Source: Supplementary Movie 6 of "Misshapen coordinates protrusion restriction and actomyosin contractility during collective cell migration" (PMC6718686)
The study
Border cells are somatic cells of the Drosophila ovary that arise in the follicular epithelium of the egg chamber, form a small cluster of 6-10 cells and migrate between the nurse cells towards the oocyte. The authors deplete Msn by RNAi in these cells, add back active forms of other proteins, and film living, dissected egg chambers to test what Msn does.

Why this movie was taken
It shows the combination of msn RNAi with RokCAT, the catalytic domain of Rho-kinase (Rok), which activates Myosin II. The cells also express LifeAct::GFP, which labels actin filaments. It is a single panel in inverted greyscale, so darker means more LifeAct::GFP signal. Spinning-disk confocal time-lapse, one frame every 3 min; the printed clock (h:min) runs from 00:00 to 04:27. Scale bar 20 µm. Black arrows added by the authors mark protrusions.

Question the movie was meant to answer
How do the position, shape and outline of a border cell cluster change over time when Msn is depleted and RokCAT is expressed?

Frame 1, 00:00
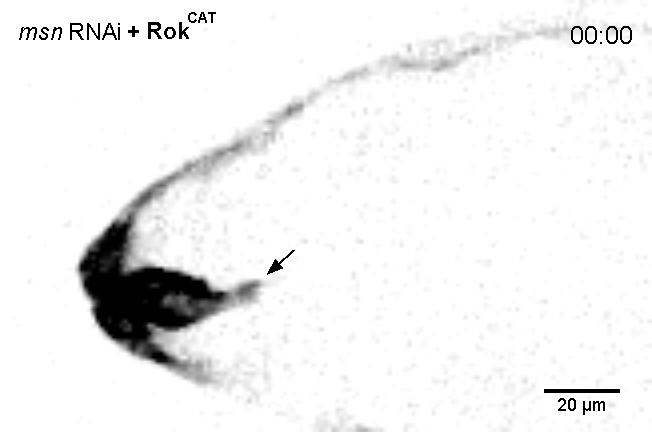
The border cell cluster is still joined to the anterior epithelium of the egg chamber but is already polarised toward the oocyte. Its tapered body extends from the LifeAct-rich anterior follicle cells into the nurse cell territory, and a single protrusion, arrowed and about 10 µm long, continues from its front. The thin follicle cells along the flank carry weaker LifeAct, while the nurse cells are unlabelled, so the apparently empty interior is really packed with large germline cells that the cluster must squeeze between. The oocyte lies further posterior, outside the visible signal.

In normal egg chambers, oocyte-derived ligands activate receptor tyrosine kinases on border cells. Rac then drives actin protrusion in a leader cell, E-cadherin grips the nurse cells and holds the cluster together, and active Myosin II at the cluster's outer edge is needed for detachment, cluster shape and normal protrusion dynamics [PMC7200163]. The experiment asks whether forcing Myosin II activation with RokCAT can compensate for the loss of Msn, presumably because Msn supports contractility.

Here the cells can clearly build a forward protrusion, but one frame cannot show whether the cluster is delayed or just about to leave. LifeAct is saturated over most of the cluster, with only a paler patch inside, so individual cells cannot be told apart.

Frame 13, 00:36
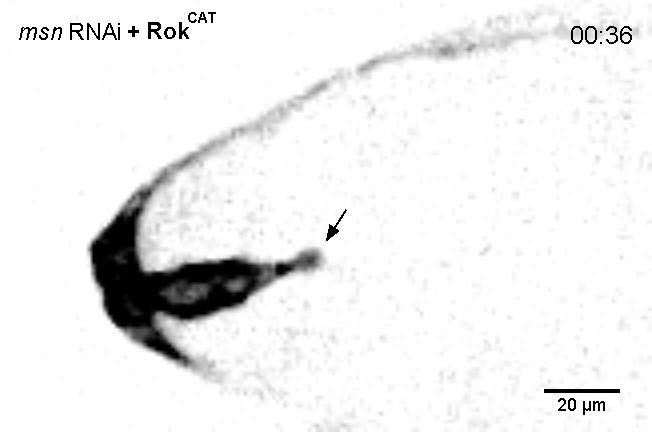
The cluster tests side protrusions but keeps returning to one leader, while its rear stays joined to the anterior epithelium. A side protrusion stands on one flank from 00:06 to 00:12, is gone at 00:15 and re-forms near the same place from 00:18. A second appears beside the leading one at 00:24, and by 00:27 only the front protrusion remains. Its tip gains about 5 µm within 3 minutes, makes no net progress while the side protrusion comes and goes, then extends again, ending about 13 µm further from the anterior pole than at the start, with a narrow neck and a swollen end. The body has moved much less, becoming longer and slimmer, so this is mostly reach rather than migration.

The side protrusions may be retracted by actomyosin, or may simply lose their grip; the movie has no myosin signal to decide. In a companion cluster with msn RNAi alone, flank protrusions can stay out for over an hour, so their quick loss here would suit added contractility, but their repeated return shows that protrusion is not confined to the front. The swollen end may be lodged between nurse cells, anchored by E-cadherin. LifeAct is stronger around the cluster's outer rim than inside, fitting a shared outer cortex.

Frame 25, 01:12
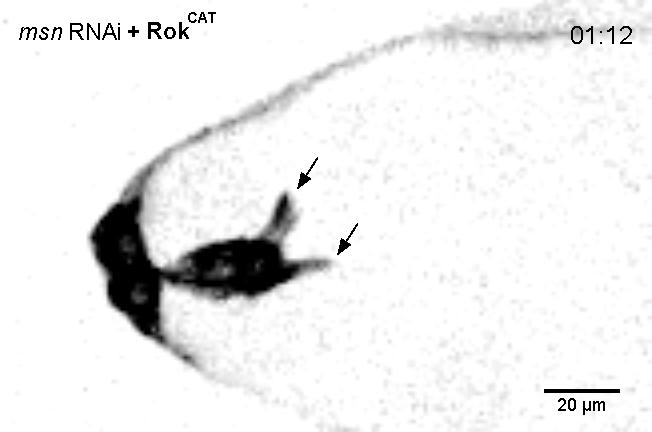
The cluster turns reach into movement: its body advances while its link to the anterior epithelium thins. The broad rear junction, about 10 µm wide at 00:36, narrows progressively to a stalk of roughly 4 µm, still connected at 01:12. The front of the body gains about 9 µm but the leading tip only about 3 µm, so the body is catching up with its protrusion.

The front protrusion shortens until 00:48, re-extends by 01:00, then shortens slightly. This cycling probably pairs Rac-driven actin assembly and grip on nurse cells with actomyosin retraction; in wild-type delamination too, the front extension repeatedly lengthens and contracts before the body follows it [PMC9519887]. The thinning rear fits contractility supplied by RokCAT, since border cells need active Myosin II to detach [PMC7200163], although forward traction could also stretch the stalk.

The single leader I described was only temporary: a faint side protrusion appears at 00:51, is longer at 00:54 and is not visible at 01:00. One near the same place grows from 01:03 into a full rival, about 12 µm long by 01:12. The 01:00 gap could reflect retraction or a shift out of focus.

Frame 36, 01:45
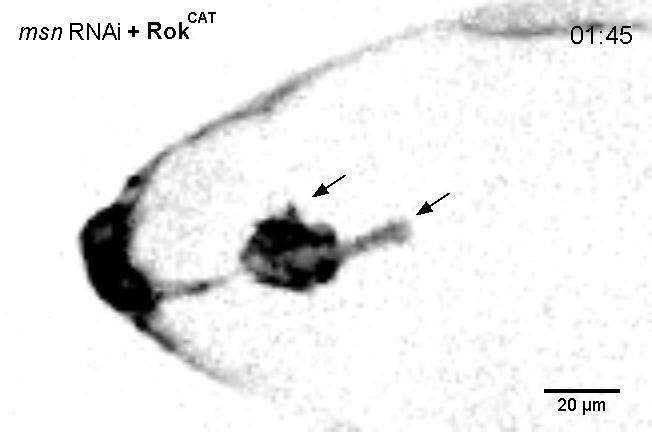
The cluster is pulling away from the anterior epithelium and migrating as a compact group, trailing a stretched tether. The rear stalk lengthens and thins from 01:24. It is barely visible at 01:33, but a thread spans the gap again at 01:39 and is thicker at 01:42, so the break was probably only a dip out of focus. At 01:45 the strand is still rooted in the epithelium and fades just behind the cluster, so the two may well still be joined.

The rear of the body advances about 19 µm and its front about 13 µm, so the cluster shortens and rounds up. This fits RokCAT-driven Myosin II contracting a shared cortex, although release of tension along the stalk would also round it. In a companion film a cluster with msn RNAi alone stays stretched and fixed to the epithelium for more than five hours, so the lengthening tether here already points to better release of the rear.

The long side protrusion is gone by 01:18, but short ones soon stand on both flanks, so protrusion is still not confined to the front. The front protrusion persists and its tip gains about 21 µm, probably because actin assembly and grip on nurse cells are strongest there. LifeAct remains rim-enriched in patches.

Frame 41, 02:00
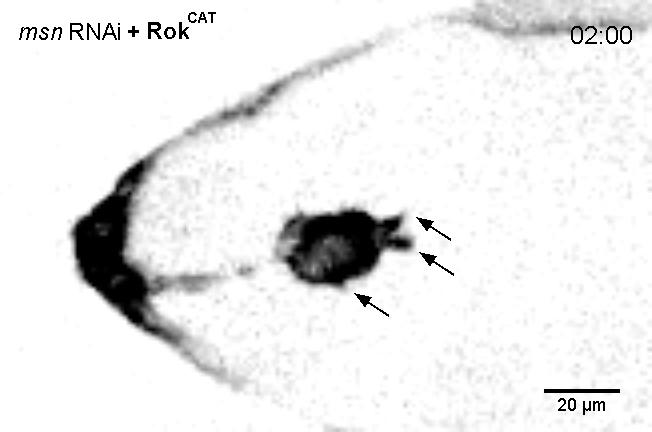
The cluster pulls its body up to its leading protrusion while the rear tether seems to give way. The body moves about 11 µm further from the anterior pole in 15 minutes. The front protrusion retracts by about 4 µm by 01:48 into a thick, LifeAct-rich knob, then is replaced by two shorter front protrusions from 01:57. Net tip gain is only about 2-3 µm, so the cluster spends its earlier reach on body movement, probably by contracting against a grip on nurse cells.

A thread still meets the rear at 01:54 and 01:57, where it draws the cluster into a point, so the tether is carrying load until then. By 02:00 it is beaded and interrupted and the rear has rounded, which suggests tension was released, though the strand has dipped out of view before.

Flank protrusions stay small, and LifeAct now forms a nearly continuous rim around a paler interior. This fits a contractile outer cortex, but LifeAct reports actin, not Myosin II activity.

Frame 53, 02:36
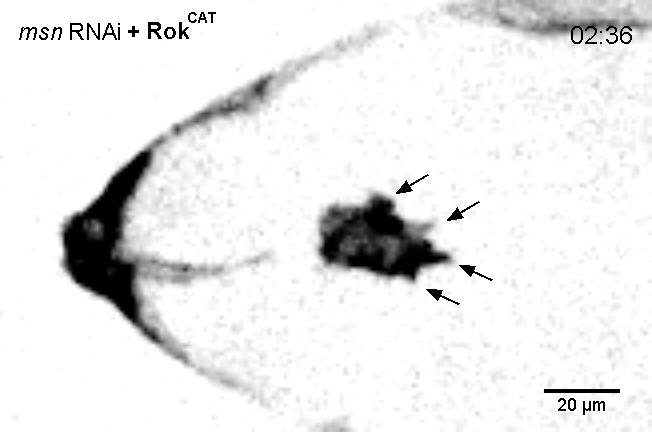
The cluster is now free of the epithelium and keeps migrating toward the oocyte, but more slowly and with less single-minded leadership. Its rear gains about 14 µm from the anterior pole in 36 minutes, roughly half the rate of the previous interval. The gap behind it persists and widens to about 12 µm, confirming detachment. The abandoned strand neither recoils nor follows and lies gently curved, so it probably carries little tension or adheres to nurse cells.

One forward protrusion dominates at 02:12 and 02:18, thickening with LifeAct, then shortens by 02:24. By 02:30 protrusions point in several directions, including a dense flank knob on a narrow neck and one near the rear. By 02:36 the knob is drawn back against the body and the rear protrusion is gone, but the outline is angular and the rim patchier.

Such retraction fits active Myosin II, although RokCAT evidently does not keep protrusion confined to the front. Contact with several nurse cell boundaries could also prompt this probing.

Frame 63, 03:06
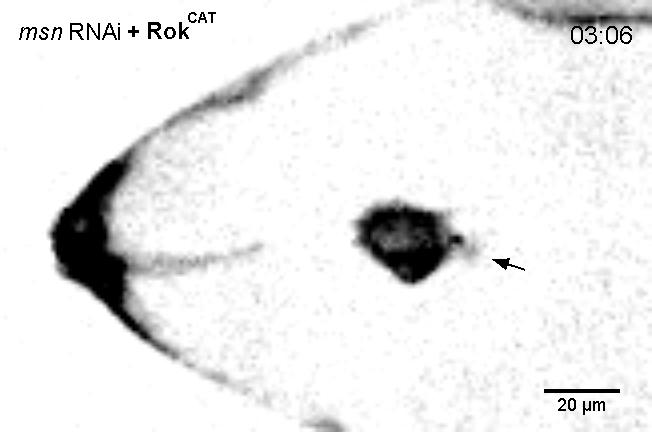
The free cluster rounds up, creeps forward while it probes several paths, then advances faster as it settles on one front protrusion. Its rear gains about 13 µm from the anterior pole, roughly the previous pace. It draws forward about 4 µm by 02:42 as the angular body compacts and the LifeAct rim becomes nearly continuous again, then gains only about 5 µm in the 18 minutes to 03:00. A last step of about 4 µm by 03:06 is largely the pole itself shifting away.

During the slow phase, a thin, weakly labelled flank protrusion appears and shrinks by 02:51, while the front is split into two diverging arms. These arms probably follow separate gaps around a nurse cell and pull in competing directions, which would slow the body without stopping it. By 03:06 one arm is gone and a short, knobbed one remains.

The compaction fits a contractile cortex, which RokCAT could supply, though loss of adhesion at the tips could also end protrusions. Two lasting arms show that restriction to one leader is not restored. The paler centre may be the polar cells, which border cells normally carry inside the cluster [PMC7200163].

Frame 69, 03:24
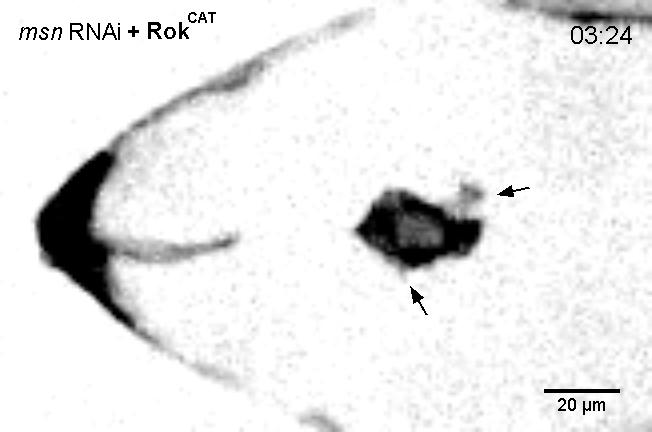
The cluster invests in its front rather than moving its rear: the leading protrusion thickens until it merges with the body, and then leadership splits again. The thin front arm extends and gains LifeAct by 03:12. It shortens into a broad-ended knob by 03:15, and its neck widens until by 03:24 it is a blunt, actin-rich front lobe. This could be cell body or cortex filling a protrusion that grips neighbouring nurse cells.

The rear gains only about 4 µm from the anterior pole, nearly all of it because the pole shifts away, so the cluster elongates with little real advance. The detached strand moves with the epithelium, confirming that the two are separate.

The single front protrusion I described at 03:06 did not last. A faint second arm appears by 03:21 and ends in a weakly labelled knob by 03:24, perhaps in another gap between nurse cells. Flank protrusions stay tiny, and the cluster stays cohesive, which says little about RokCAT because clusters can hold together without it. The new split shows again that RokCAT does not enforce one lasting leader.

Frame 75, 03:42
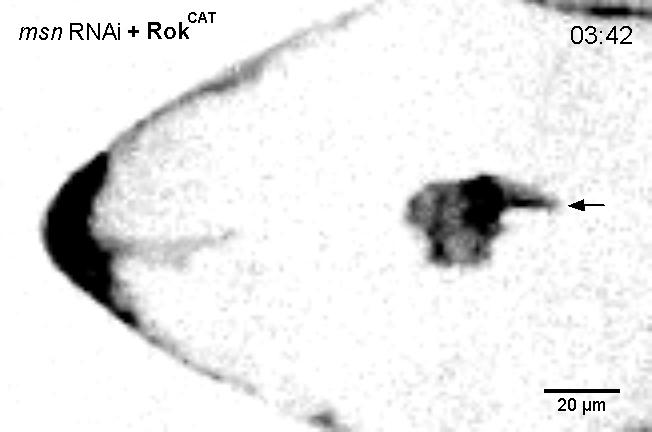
The cluster resets its leadership: it draws in the old front, briefly probes with several protrusions, then commits to a new leader. The blunt front lobe is pulled into the body and both arms dwindle, so by 03:30 the cluster is rounded with only a faint spike ahead. By 03:36 small protrusions fan across the front. One dominates from 03:39 and reaches about 14 µm by 03:42, growing from a LifeAct-dense base on the same side as the faint second arm of 03:24, though whether the same cell makes it is unclear.

The rear gains about 12 µm from the anterior pole but the body's front only about 4 µm, so the cluster shortens, as expected if contraction retrieves the rear. RokCAT-driven Myosin II could power this.

The continuous LifeAct rim gives way to patches, with paler cells at the rear and one flank. Cells may be changing places or the cluster turning, but a focal shift could contribute. Concentration of LifeAct at the new protrusion's base suggests actin is being assembled in the leader.

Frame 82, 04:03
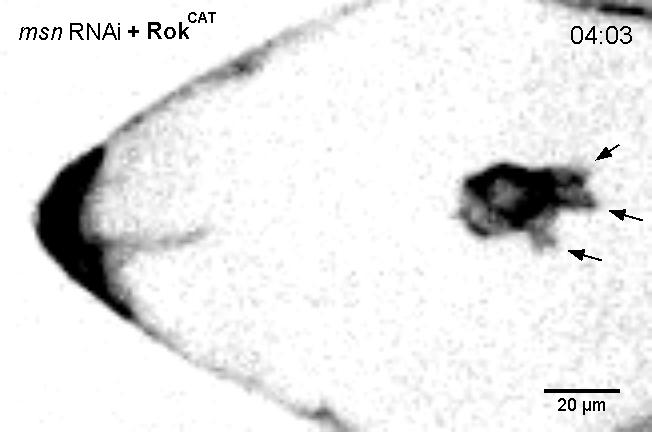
The lead cell appears to move its body into the protrusion while the rest of the cluster follows. The front protrusion widens by 03:48, and by 03:54 a pale, rounded bulge sits beside its LifeAct-rich spike. By 04:00 the bulge is a lobe with a LifeAct rim around a pale core, probably a cell body with its nucleus. In other work, border cell nuclei have been proposed to help wedge nurse cells apart in this way.

The rear gains about 16 µm from the anterior pole, half of it by 03:48 and about two thirds by 03:51, then moves more slowly. The tip gains about 11 µm, so the cluster shortens slightly. A faint protrusion near the rear is gone by 03:54, through contraction or lost adhesion.

Leadership splits again at 04:03: the lobe ends in two protrusions and a third emerges from the flank. Several pale areas outlined by LifeAct now look like individual cell interiors, so my suggestion that the paler centre marked polar cells is weakened.

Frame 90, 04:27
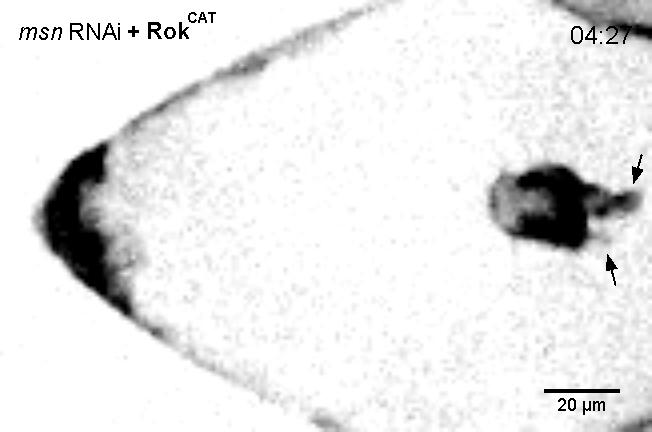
The cluster's body catches up with its lead lobe, then starts another reach toward the oocyte. The lobe still has a pale core with a LifeAct rim at 04:06 and forks by 04:12. At 04:15 it is joining the body along one side, still spiked and separated from a flank protrusion by a cleft, and by 04:18 the two form a broad oval, with the front edge almost unmoved while the rear came forward. This supports the lead cell going ahead and the others closing up. A second, pale-cored bulge on the flank carries its own spikes from 04:12 to 04:21 and is absorbed by 04:24, so it was probably another cell trying to lead.

The rear gains about 7 µm in 24 minutes, slower than before. A thin front spike at 04:18 thickens by 04:21, shortens by 04:24, then a beaded protrusion reaches about 14 µm by 04:27. LifeAct is now dense at the front and weak at the rear, perhaps because paler cells were left trailing.

The abandoned strand shortens after 04:12 and is gone by 04:24, through slow retraction or loss of focus.

The movie ends with a free, cohesive cluster, its rear about 118-120 µm from the pole. A companion cluster with msn RNAi alone is still anchored at this age of its film, so release of the rear fits restored contractility. Repeated splitting shows that Myosin II activation alone does not confine protrusion to one leader.

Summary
Border cells move as a cohesive group: actin-driven protrusions grip nurse cells, and active Myosin II is needed for detachment, cluster shape and normal protrusion dynamics [PMC7200163]. Here the cluster starts joined to the anterior epithelium with one forward protrusion (00:00). It first reaches more than it moves, then its body advances while the rear junction thins (00:36-01:12). It compacts as the tether stretches (01:45), and the last thread, still taut at 01:57, gives way around 02:00.

The free cluster then advances unevenly, its rear going from about 43 µm from the anterior pole at 01:45 to about 120 µm at 04:27, of which roughly 11 µm comes from the pole shifting away. It alternates between extending a leader, pulling the body up and splitting its leadership again (02:27-02:36, 02:51-03:03, 04:03-04:21). From 03:48 a pale-cored lobe, probably the lead cell body, goes ahead and the rest closes up by 04:18. The movie ends with a new forward reach, still between the nurse cells.

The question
The cluster changes from a tapered, attached mass (00:00) to a compact, detached group (02:00), and its rear ends about 120 µm from the pole (04:27). Its outline cycles between rounded with a LifeAct-rich rim (02:00, 02:42) and angular with several protrusions (02:30, 03:36). A front protrusion often dominates (01:45, 03:42), but no leader lasts.

Companion films from the same study make the comparison possible. With msn RNAi alone, the cluster stays stretched and anchored to the epithelium past five hours; with msn RNAi plus active Moesin (MoeT556D) it is also still attached at the end, after about four and a half hours; a control is clear of the epithelium by about 00:30. So RokCAT goes with recovery of detachment, though later and slower than in that control, whose rear is already about 86 µm from the pole at 01:42. Confinement of protrusion is not recovered: the authors' arrows mark two or more protrusions in about two thirds of frames here, against about one in seven in the control and more than four in five with msn RNAi alone. The authors state the same result: RokCAT rescues detachment but not protrusion restriction. This suggests that Msn frees the rear through Myosin II and restricts protrusions by something else, and the mostly single protrusion in the active Moesin film fits a route through Moesin. Each film shows one cluster and none reports Myosin II activity, so the mechanism remains an inference.

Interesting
1. The cluster leaves a long strand rooted in the epithelium, which lasts for about two hours after detachment (02:00-04:12), whereas the companion control leaves cleanly with no visible tether. RokCAT may let the cluster break away without restoring the normal orderly release of the rear. The strand could be a remnant torn from a border cell, or a stretched follicle cell process. It is clear in this cluster, but its origin and frequency are uncertain. Membrane and nuclear markers, laser cutting of the tether and more clusters of each genotype would test this.

2. The lead lobe with a pale core precedes a body catch-up (03:54-04:18), suggesting that one cell's nucleus opens the path before the group follows. I am moderately confident in the sequence, less so in the nucleus. A nuclear marker with LifeAct, and lamin depletion in border cells, would test it.

3. The extra protrusions may come from lost Msn or from RokCAT itself, because both loss and constitutive activation of Myosin II delay delamination and cause excess, misdirected protrusions in other work [PMC8547955]. Confidence is moderate, since the movie cannot separate the two. RokCAT alone, graded RokCAT expression, and RokCAT combined with active Moesin in Msn-depleted cells, each with a Myosin II reporter, would distinguish them.

